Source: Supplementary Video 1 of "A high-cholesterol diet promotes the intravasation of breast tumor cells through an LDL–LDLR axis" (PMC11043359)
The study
The authors ask whether a high-cholesterol diet and LDL affect how breast tumor cells enter the bloodstream, using mouse models and cultures of tumor cells with endothelial cells.

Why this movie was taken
To watch live how individual tumor cells interact with endothelial cells in 2D. Tumor cells (probably human MDA-MB-231 expressing GFP; the line is not stated for this movie) were treated with 100 µg/ml LDL or control solution for 6 h, detached, and plated on a confluent monolayer of human umbilical vein endothelial cells (HUVECs) on gelatin. Which treatment is shown is not stated. The view is a single grey transmitted-light panel with no fluorescence colour, clock or scale bar. The text refers to two tumor cells, one on the left and one on the right; these appear to be the two bright round cells in the first frame. Pictures were taken every 5 min; 69 frames would cover roughly 5.5 h if none were dropped.

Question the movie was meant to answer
What do tumor cells do after being placed on an endothelial monolayer, and how do they and the neighbouring endothelial cells change shape and position?

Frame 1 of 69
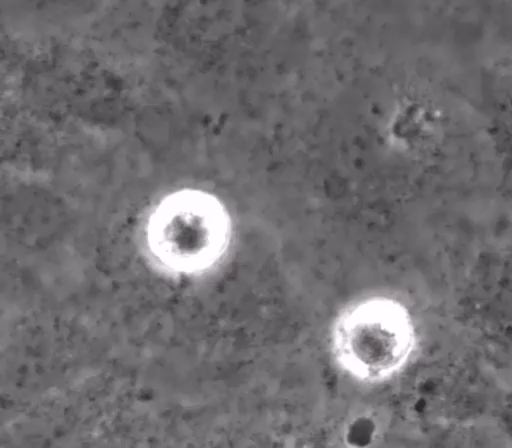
The system pairs breast tumor cells with the cell layer that lines blood vessels. HUVECs form a thin sheet held together by VE-cadherin junctions, whose actin-linked tension lets neighbours part and reseal while keeping the barrier closed. A tumor cell on this sheet must first adhere, through adhesion receptors and integrins, then flatten by actin-driven protrusion. In other work, such cells push between endothelial cells, making them retract, and reach the matrix beneath, here gelatin. The experiment asks whether the tumor cells do this and how the endothelium yields; LDL could alter adhesion or junctions, but the treatment shown here is unknown.

At the start, both tumor cells are still rounded, as expected after detachment, when cortical tension dominates and few adhesions pull them flat. Their thick, tall bodies refract light strongly, giving the bright phase halo, and neither shows a clear protrusion. They probably rest on top of the sheet, loosely attached, although a single frame cannot show how firmly. Around them the endothelial cells lie so flat that their borders are barely resolved, with granular cytoplasm and no obvious gap beside either tumor cell. The sheet therefore looks continuous, but junction integrity cannot be judged without a label.

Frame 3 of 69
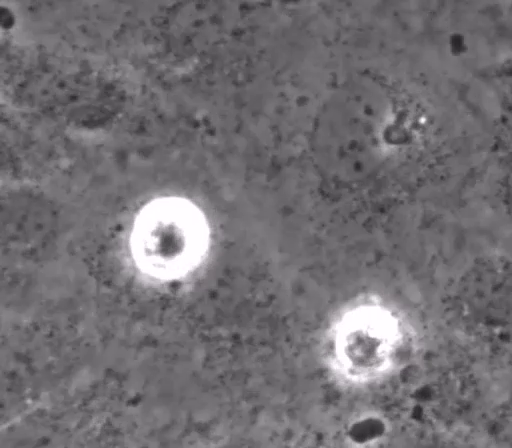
The right tumor cell has started to engage its surroundings, while the left one remains a tense, rounded ball. The right cell's smooth outline becomes ragged, and small grey lobes appear at its margin, especially on the side away from the left cell, as its bright halo narrows. Pressure is probably pushing membrane out as blebs where the cortex is weak, or actin is building the first thin protrusions; five-minute sampling cannot separate these. Such edge activity would let the cell probe the endothelium and make adhesions, but it has not yet spread.

The left cell stays round and in the last five minutes moves about a sixth of its diameter away from its partner, well beyond the small shift of the nearby endothelial granules. This suggests rolling or loose attachment rather than crawling, since it has no visible leading edge.

The HUVEC sheet shows no clear retraction or gap beside either cell. A broad oval nucleus with dark nucleoli is now discernible in one endothelial cell, probably through better focus.

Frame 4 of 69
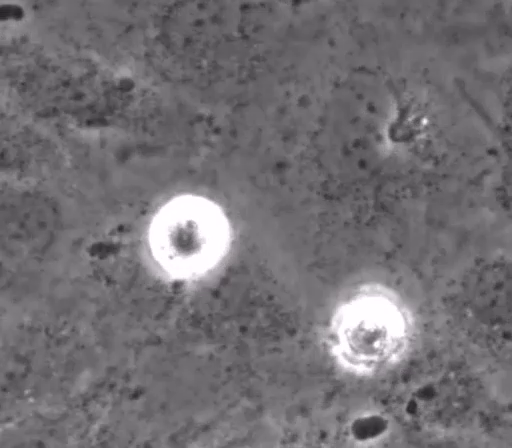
The left tumor cell is still only loosely held by the endothelium. In one interval it moves about a fifth of its diameter toward the right tumor cell's side, undoing the shift of the previous five minutes, while endothelial granules just beneath its edge barely shift. This is therefore real movement over the sheet rather than drift. The cell stays round and bright with no leading edge, and it swings out and back instead of making progress, so being rocked by fluid on a weak or flexible attachment is likelier than crawling; contacts hidden under its body cannot be excluded.

The right cell keeps remodelling its surface without spreading. The grey lobes on its far side have not persisted, and thin, curved fringes now lie along other parts of its margin. Such turnover within five minutes favours blebbing, in which membrane bulges out and the actomyosin cortex pulls it back, over a growing lamellipodium, although ruffling remains possible. Its body also shifts modestly, in a different direction from the left cell.

The HUVECs show no visible retraction or gap beside either cell, so there is no sign yet of invasion.

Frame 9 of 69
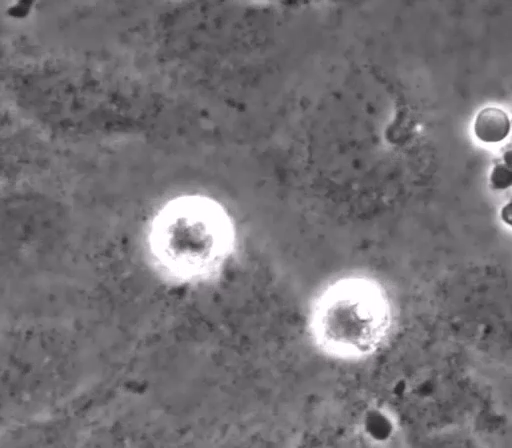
The right tumor cell is cycling through protrusion and retraction without committing to spread. Its edge lobes repeatedly change sides: one bulges beside the body, away from the left cell, then another, enclosing a dark pocket, forms on the opposite side; a broad fringe follows toward the left cell. By the current frame they have largely withdrawn, leaving a rounder, smoother body. Actomyosin tension is probably retracting blebs or ruffles before lasting adhesions can anchor them. The cell ends modestly closer to its partner, more than endothelial drift explains, but without a stable front, crawling and passive shifting remain hard to separate.

The left cell now largely holds its position, so its earlier shift did not become sustained rolling, and it may have gained some adhesion. Its lower margin roughens slightly, perhaps the first edge activity.

The endothelium shows no persistent gap beside either tumor cell. Small round bodies appear at the far right, smaller than the tumor cells; they could be drifting debris or blebs from a dying cell.

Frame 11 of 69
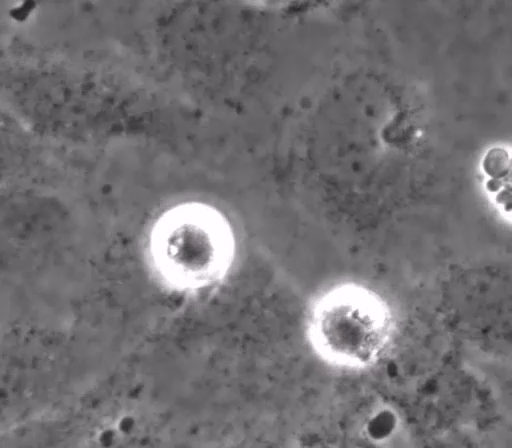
The left tumor cell is now beginning to probe the endothelium. The roughness along its lower margin has become a few short, thin spikes that reach onto the sheet, while its body stays round and tall. They are probably actin-rich filopodia or retraction fibres: filopodia would be testing for adhesion sites, whereas fibres would mark points already stuck as the body shifts. The cell still rocks, moving about a tenth of its diameter one way and most of the way back, more than the endothelium drifts, so these contacts do not yet hold the body still.

The right cell still turns over small lobes on the side away from its partner, without a lasting front. Activity returning repeatedly to that side may reflect a locally weaker cortex. In the last five minutes a small dark body lying on the sheet moves toward this margin, perhaps pulled by a thin protrusion or carried by fluid.

Between the tumor cells, a faint line sharpens where granular endothelial cytoplasm meets a smoother area. It is probably an endothelial border or overlapping edge, although a thin tether between the tumor cells cannot be excluded. If it is a border, both cells sit near a junction, where tumor cells often cross in other systems, but no gap has opened here.

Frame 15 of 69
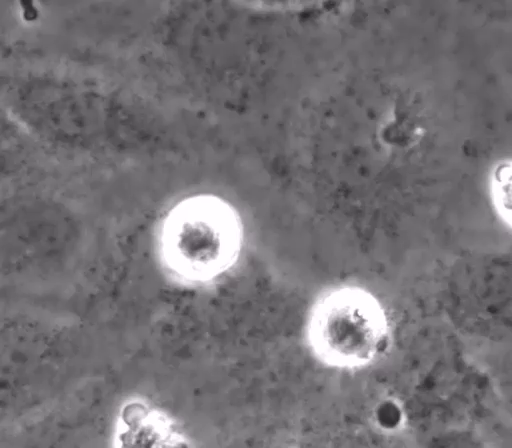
The left tumor cell has not turned its probing into firm attachment. The short spikes at its lower margin withdraw, leaving a tall, nearly smooth sphere that has shifted about an eighth of its diameter beyond endothelial drift, sideways rather than toward its partner. The spikes were therefore transient filopodia or retraction fibres, and cortical tension still outweighs adhesion.

The right cell holds its place and becomes rounder as its edge lobes largely subside. The small dark body that lay on the sheet reaches its outer margin in the first five minutes and stays there. It is therefore probably a fragment or particle the cell has captured, not a leftover lobe, and it suggests that this margin is adhesive.

The round bodies noted earlier belong to a larger, grape-like cluster, and a second cluster enters below the left cell. Both resemble blebbed, dying cells, although clumped debris is possible; their large shifts suggest loose attachment.

The endothelium stays flat and closed beside both tumor cells. Granules and fine threads in one nearby endothelial cell, probably mitochondria and vesicles, rearrange into a more radial pattern, suggesting active transport. The faint line between the tumor cells blurs, leaving border or tether unresolved.

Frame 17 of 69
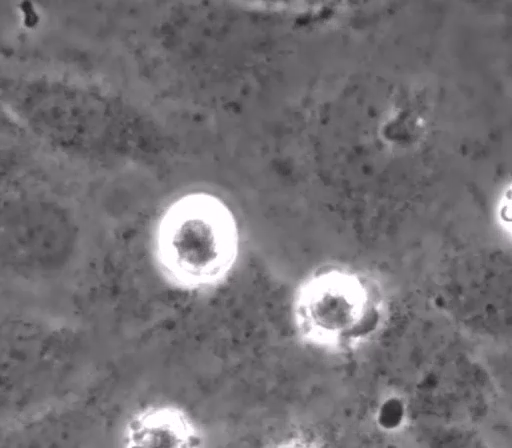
The right tumor cell has abruptly resumed protruding, and its contents now shift toward its partner. Almost all of this happens in the last five minutes: a dark crescent-shaped lobe swells on the side away from the left cell, a thin fringe rises above it, and small lobes dot the opposite edge. The bright, thick body becomes smaller and moves roughly a fifth of its diameter, well beyond the small shift of nearby endothelial granules. The far margin stays near the same granules, so the cell is deforming, not simply sliding. Cortical tension has probably given way at several sites, forming broad blebs as cytoplasm redistributes; early spreading on new adhesions is an alternative that only persistence would support.

The left cell becomes slightly oval but stays tall and unspread.

The faint line between the tumor cells holds its place on the sheet as the right body approaches, modestly favouring an endothelial border over a tether. No gap opens beside either tumor cell.

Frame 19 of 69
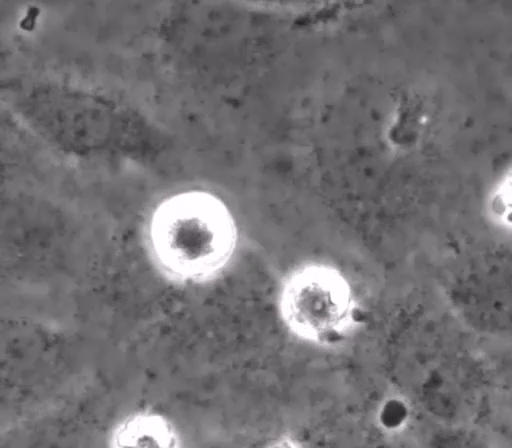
The right tumor cell has moved its whole body toward its partner rather than spreading. The side facing the left cell advances while the broad crescent lobe on the opposite side collapses, within the first five minutes, into small dark pieces that stand out as knobs at the trailing edge; at least one may be the dark body already docked there. The body moves about a fifth of its diameter, mostly in the last five minutes and clearly more than nearby endothelial granules. Contracting cortical actomyosin is probably pulling the lobe in, consistent with bleb-assisted, weakly adhesive migration. Passive displacement remains possible because no leading protrusion is visible. The lobe's loss argues against the early spreading considered earlier.

The left cell returns from oval to round, still tall and without spikes, and in the last five minutes it rocks about a tenth of its diameter away from its partner, so its cortex again dominates over adhesion.

The faint line between the cells sharpens but stays with the sheet, and similar edges appear on the far side of the left cell. Both tumor cells therefore probably lie along an endothelial border, although better focus may contribute. The endothelium shows no gap beside either tumor cell.

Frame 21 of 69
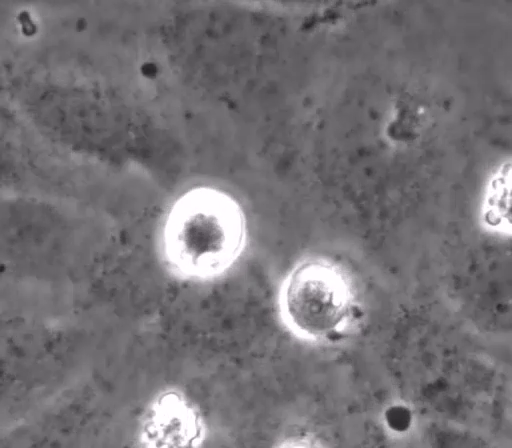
The right tumor cell appears to be losing height while staying in place, perhaps the first step toward settling onto the endothelium. Its grey interior expands stepwise across the body and its refractile rim thins, exposing a smooth curved margin on the side facing its partner, yet its footprint barely grows. The cortex may be relaxing so the cell flattens, or a broad bleb may be lifting off it; loss of refractility in an ailing cell, or a focus change, is also possible. The knobs at its former trailing edge persist, perhaps as anchored remnants or captured fragments.

The left cell keeps rocking: it swings back in the first five minutes and then moves about an eighth of its diameter, ending nearer its partner by a similar amount, while nearby granules shift less. It becomes oval and a rounded bulge appears low on its body, probably a bleb, so its quiet cortex is again yielding.

Another endothelial edge becomes visible beyond the left cell, suggesting overlapping or shifting HUVEC margins, but no gap opens. The blebbed cluster below the left cell travels farther than either tumor cell, consistent with loose attachment.

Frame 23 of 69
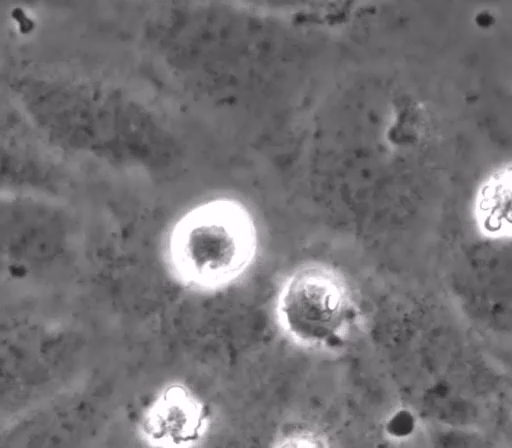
The right tumor cell keeps losing height without yet spreading outward. Grey, textured cytoplasm now fills most of its body, the refractile rim thins and breaks up, and the dark region extends to the margin near the anchored knobs, yet its footprint hardly changes. Because the left cell stays strongly refractile, a focus change alone is unlikely. The cortex may be relaxing as the underside gains adhesions, or the cell may be sinking slightly into the endothelium. Rounded, vacuole-like bodies inside it shift and deform, so cell stress remains possible. A faint pale fringe beyond the knobs could be a first thin protrusion.

The left cell barely moves at first, then advances roughly a seventh of its diameter toward its partner in the last five minutes, while nearby granules shift much less. It becomes lopsided but stays tall, suggesting cortical contraction with weak attachment; no leading lamella shows active crawling.

The endothelium opens no visible gap, so invasion is not yet evident.

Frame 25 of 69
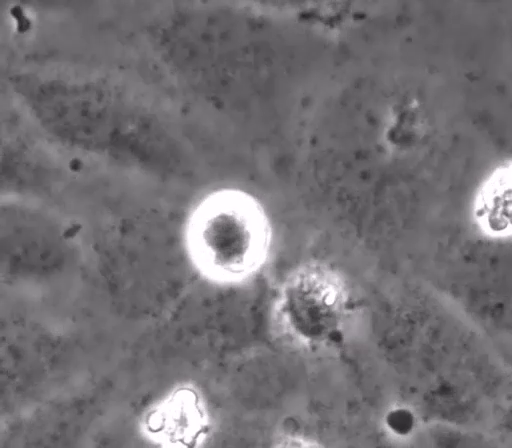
The right tumor cell has lost most of its tall, rounded form and now appears to be settling into or onto the endothelium. Over both steps its smooth refractile rim breaks into granular patches and its outline starts to blend with the HUVEC sheet, while the neighbouring left cell stays bright. Its cortex is probably relaxing as the underside gains adhesions, perhaps while it sinks between endothelial cells. The footprint has hardly widened and the contents look coarse, so cell damage remains possible.

Beyond the persistent knobs, the pale fringe becomes a smooth, granule-free patch with a clearer edge. It could be a thin tumor-cell lamella, a cleared endothelial margin or a small opening in the sheet; this is the first candidate gap, but its identity is unresolved.

The left cell stays round and moves about a fifth of its diameter, mostly in the last five minutes, while nearby endothelium barely shifts. This narrows the space to its partner, but without a visible front, active migration and passive displacement remain inseparable.

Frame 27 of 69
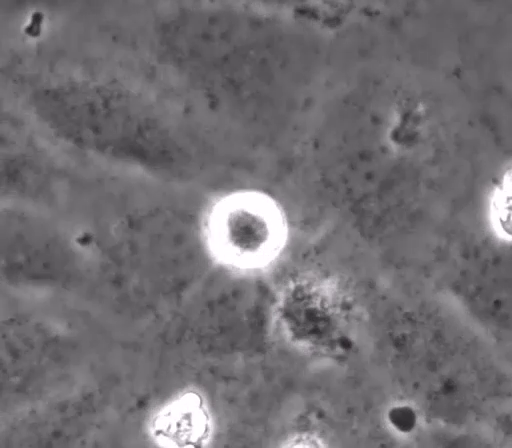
The right tumor cell has now almost entirely given up its tall, rounded form and lies low, at about the height of the endothelium. Most of this happens in the last five minutes: its remaining bright, thick spot disappears and its margin breaks up, leaving a coarse, granular patch that extends slightly farther on the side away from its partner. The whole loss of height has taken about 35 min. In other work, MDA-MB-231 cells on HUVECs turn from bright to dark in phase contrast over 40–60 min as they spread between endothelial cells [PMC4183660], so the right cell is probably working in among its neighbours here. A damaged, collapsing cell would look similar, and this view cannot show whether it lies above or below the sheet.

The smooth patch beside the knobs fades, while a smaller pale lens appears just below them. This turnover favours a thin, changing lamella or ruffle over the stable endothelial gap considered earlier.

The left cell stays tall and round and moves about a seventh of its diameter beyond endothelial drift, slowing in the last five minutes. It still shows no leading front, so weakly attached movement remains likely.

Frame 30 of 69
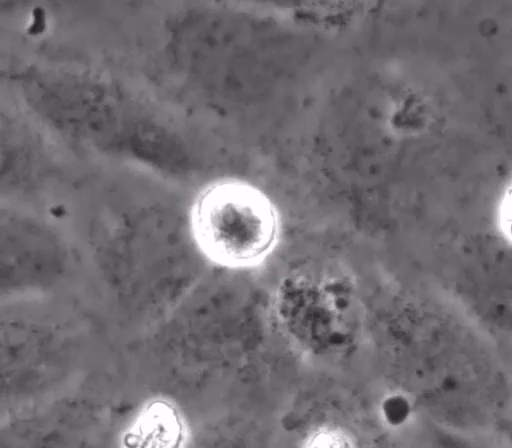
The right tumor cell stays low and compact, and its interior resolves into separate dark round bodies that persist through the interval. These are probably vesicles or vacuoles now visible because the cell is thin and no longer strongly refractile. The cell has not spread outward, so settling between or beneath endothelial cells remains possible, but coarse vacuolation keeps damage equally plausible.

The left cell reverses its earlier approach, moving about an eighth of its diameter away from its partner, fastest in the first five minutes, while nearby endothelium shifts little. Reversal without a front suggests its adhesion is still weak. It also widens slightly, its grey centre enlarges and a curved contour emerges inside its rim on the side facing its partner. The right cell began losing height in a similar way, so this may be early cortical relaxation.

Faint endothelial edges converge on the left cell from several sides, so it probably sits near a multicellular junction, a favoured crossing point in other systems. No gap opens there.

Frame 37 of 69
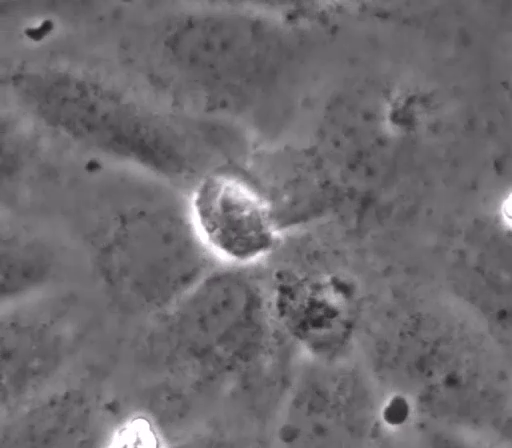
The left tumor cell is now repeating its partner's loss of height, roughly an hour later, and appears to be settling at an endothelial junction. It first turns oval, then its refractile rim gives way on the side facing the right cell. Thinning spreads to the upper margin, leaving one thick bright edge on the opposite side. Its wandering has largely stopped, so its grip has probably strengthened. Its thick body narrows, which could mean sinking between or beneath HUVECs, thin spreading beyond the visible body, or volume loss through damage.

About midway, a thin process appears at the margin facing its partner and lengthens to more than half a cell diameter. The zone along its upper side darkens as it forms, so it looks like the edge of a thicker sheet that starts at the tumor cell rather than a free thread. It could be the tumor cell's first thin lamella or an endothelial edge pulled taut. A ruffled margin also emerges just above the cell, suggesting that neighbours are reshaping or that the cell is spreading there, without a clear gap.

The right cell stays low and compact while its dark vesicles rearrange. Endothelial borders now fan out from its lower edge, modestly supporting insertion at a junction.

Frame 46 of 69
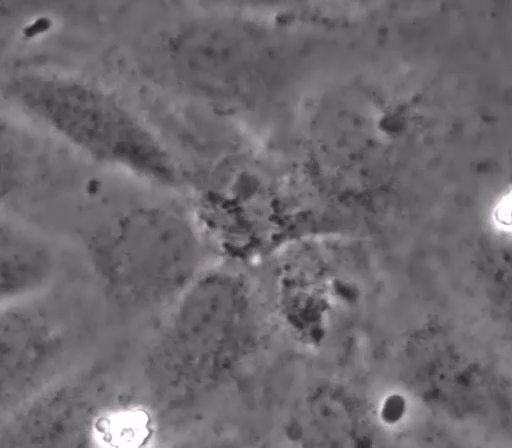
The left tumor cell has now lost its height too and lies level with the endothelium, at the point where several HUVEC borders meet. Its last thick rim, on the side away from its partner, fades gradually and then largely collapses within about ten minutes midway. As it collapses, dark granules stream out of the compact body and settle in clumps over a wider area, and a smooth grey body, perhaps a vacuole or a nucleolus, appears within a faint rounded outline at its upper side. The cell has probably inserted into the junction and spread between or beneath HUVECs; rupture with organelle dispersal would look similar.

The thin process toward its partner outlasts the tall body and becomes a smooth curved border. The granules enter the dark zone on one side of this border and, along it, stop there, so it is probably the spreading tumor cell's own margin, or its contact line with a HUVEC, rather than a free protrusion. HUVEC margins stay close around the site, without an open gap.

The right cell's dark vesicles cluster more tightly while its outline fades, consistent with endothelial covering or continued degeneration.

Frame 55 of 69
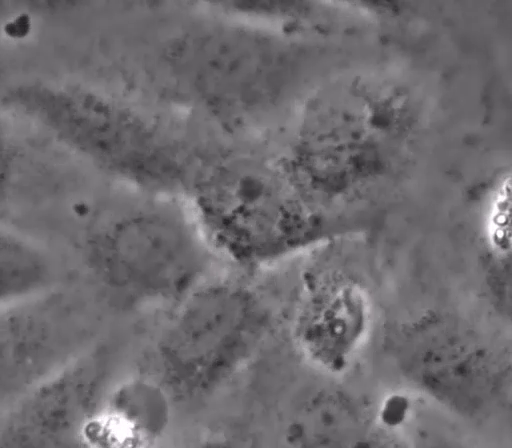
The left tumor cell now looks like a flattened cell wedged among the HUVECs rather than a ruptured remnant. Its scattered dark clumps gather below a faint, nucleus-like outline, and the single large grey body inside persists, so it is more likely a nucleolus than a vacuole; the nearest clear HUVEC nucleus has several small nucleoli instead, which modestly favours a tumor-cell nucleus, although an overlying HUVEC is not excluded. The curved border toward its partner straightens, sharpens and joins another edge at a pointed corner. The dark granules lie inside both edges, so they are probably the tumor cell's own margins against its neighbours, pulled taut by actomyosin on either side.

The right cell changes abruptly: within five minutes a sharp rim appears on the side away from its partner, where the separate dark knob disappears, perhaps drawn in, and the rim keeps brightening afterwards. The cell stays oval, with a bright-centred vacuole. Renewed cortical tension or emergence from beneath HUVECs could explain this, as could vacuolar swelling. Its low state was therefore not final.

The blebbed cluster below the left cell later inflates a large smooth blister, strengthening the case for dying cells. No gap opens beside either tumor cell.

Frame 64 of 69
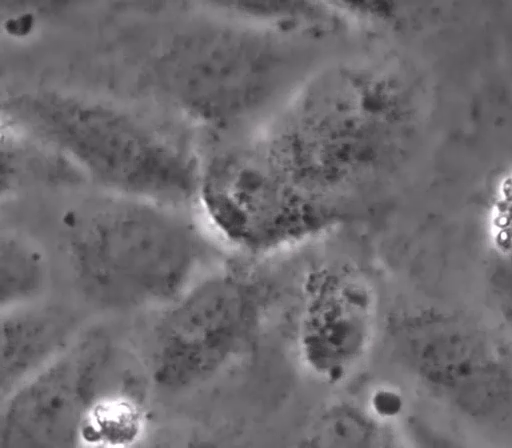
The right tumor cell is relaxing its renewed tension and settling into a slightly longer, flatter oval. Its thick rim, on the side away from its partner, thins into a more even margin over about 25 minutes. The bright-centred vacuole fades over the same period, and the dark vesicles gather toward the opposite side, leaving a smooth grey area that may be the nucleus. This ordered rearrangement makes progressive collapse less likely, though the vesicle load still suggests stress.

The left cell holds its place at the junction with its nucleolus-like body intact. Its granules compact against a margin that rounds up and brightens, probably as actomyosin pulls that edge taut. Its other granules now intermingle with those of the cell above, so one probably overlaps the other; which lies on top is unresolved.

Neighbouring HUVEC borders sharpen, and a smooth pale wedge persists where they meet beside the left cell: a thin lamella or a small gap. The blister on the dying-looking cluster keeps expanding while its contents lose contrast, leaving only a faint outline, as expected if its membrane has become leaky and the contents are diluting rather than if it had burst or deflated.

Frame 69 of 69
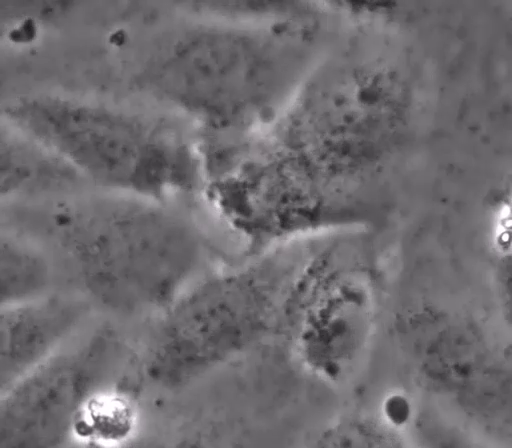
Both tumor cells end the movie embedded at the level of the endothelium and still remodelling, which fits living cells integrating at HUVEC junctions. The left cell's rounded, bright margin relaxes within about ten minutes into a ragged edge bordering a broader, smooth pale strip. Tension there has probably dropped while a thin lamella extends, although retraction exposing gelatin would look similar. Its granules bunch behind this edge, and the nucleolus-like body becomes hard to follow by the end, weakening that identification. The border facing its partner lengthens and joins a neighbouring HUVEC margin in one smooth arc, probably as a shared, tensed edge.

The right cell loses its outline on the side toward the left cell, and its vesicles string out there while its opposite end tapers. This favours spreading or covering by HUVECs over collapse.

Overall, both cells went from tall and loosely held to flat and junction-associated, without an unmistakable gap; whether they crossed beneath the sheet remains unresolved, and so does any LDL effect.

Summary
Tumor cells placed on an endothelial sheet must shift from cortical tension, which keeps them round, to adhesion, which pulls them down. HUVECs can accommodate them by remodelling actin-linked junctions. For about the first 95 min, both tumor cells stayed tall and weakly held. The right cell cycled through lobes, probably blebs, and moved toward its partner at about 75–90 min. The left cell put out brief spikes and rocked back and forth, often by a tenth of its diameter or more, without a stable front.

The right cell lost its height first, at about 95–130 min, with little widening. The left cell drifted toward it until about 130 min, backed off slightly, and then lost its own height at about 150–210 min, roughly an hour after its partner, ending where several HUVEC borders meet. Its granules then spread into a wider area bounded by edges that sharpened and straightened. The right cell abruptly regained a rim at about 245 min, then relaxed into a flatter oval. By 340 min both lay level with the endothelium, still rearranging granules and margins. They probably inserted at junctions, although their position above, between or beneath HUVECs is unresolved.

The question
The movie answers this partly. It clearly shows tumor cells going from round, tall and mobile (frames 1–19) to low and integrated at endothelial level: the right cell in frames 20–27, the left in frames 31–43. Before that, the distance between their centres roughly halved. This bright-to-dark change matches what has been called incorporation: in other work, MDA-MB-231 cells took 40–60 min to displace HUVECs and spread between them, not beneath them [PMC4183660]. A tumor cell in the companion Supplementary Video 2 darkens in the same way within about 40 min, while a flat neighbour blebs and rounds up; no neighbour does that beside the tumor cells here. Margins near the left cell became ruffled, taut and longer (frames 37–69); some are probably the tumor cell's own edges pressed against HUVECs. Borders also fanned out from the right cell (frame 37), so HUVECs probably reshaped. No unmistakable gap opened; the pale strip beside the left cell (frames 64–69) could be a lamella or exposed gelatin. Crossing beneath the sheet is not demonstrated, cell identities blur late, and without a stated treatment or control any LDL effect is unanswerable.

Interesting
1. Both tumor cells moved without a visible leading lamella, and the right cell advanced as its rear lobe collapsed. This could be bleb-assisted, weakly adhesive migration; confidence is low to moderate, since passive displacement fits too, especially for the left cell, whose shifts often reversed. Faster imaging of labelled actin and membrane, with myosin inhibition and bead controls, would test it.

2. HUVEC borders became more visible around both cells, but also farther away. The tumor cells may raise junctional tension locally, or the whole monolayer may be contracting or coming into better focus. I am confident the borders sharpened, but not of the cause. VE-cadherin imaging and traction measurements, with and without tumor cells, would separate these and show which edges are tumor and which endothelial.

3. The flattened right cell held many dark vesicles that regrouped while it first regained, then relaxed, a thick rim. These could be lysosomes, lipid stores or stress vacuoles. The rearrangement is clear; their identity and the cell's health are not. Lipid, lysosome and viability dyes, plus GFP confocal imaging, would identify them and show the cell's depth.

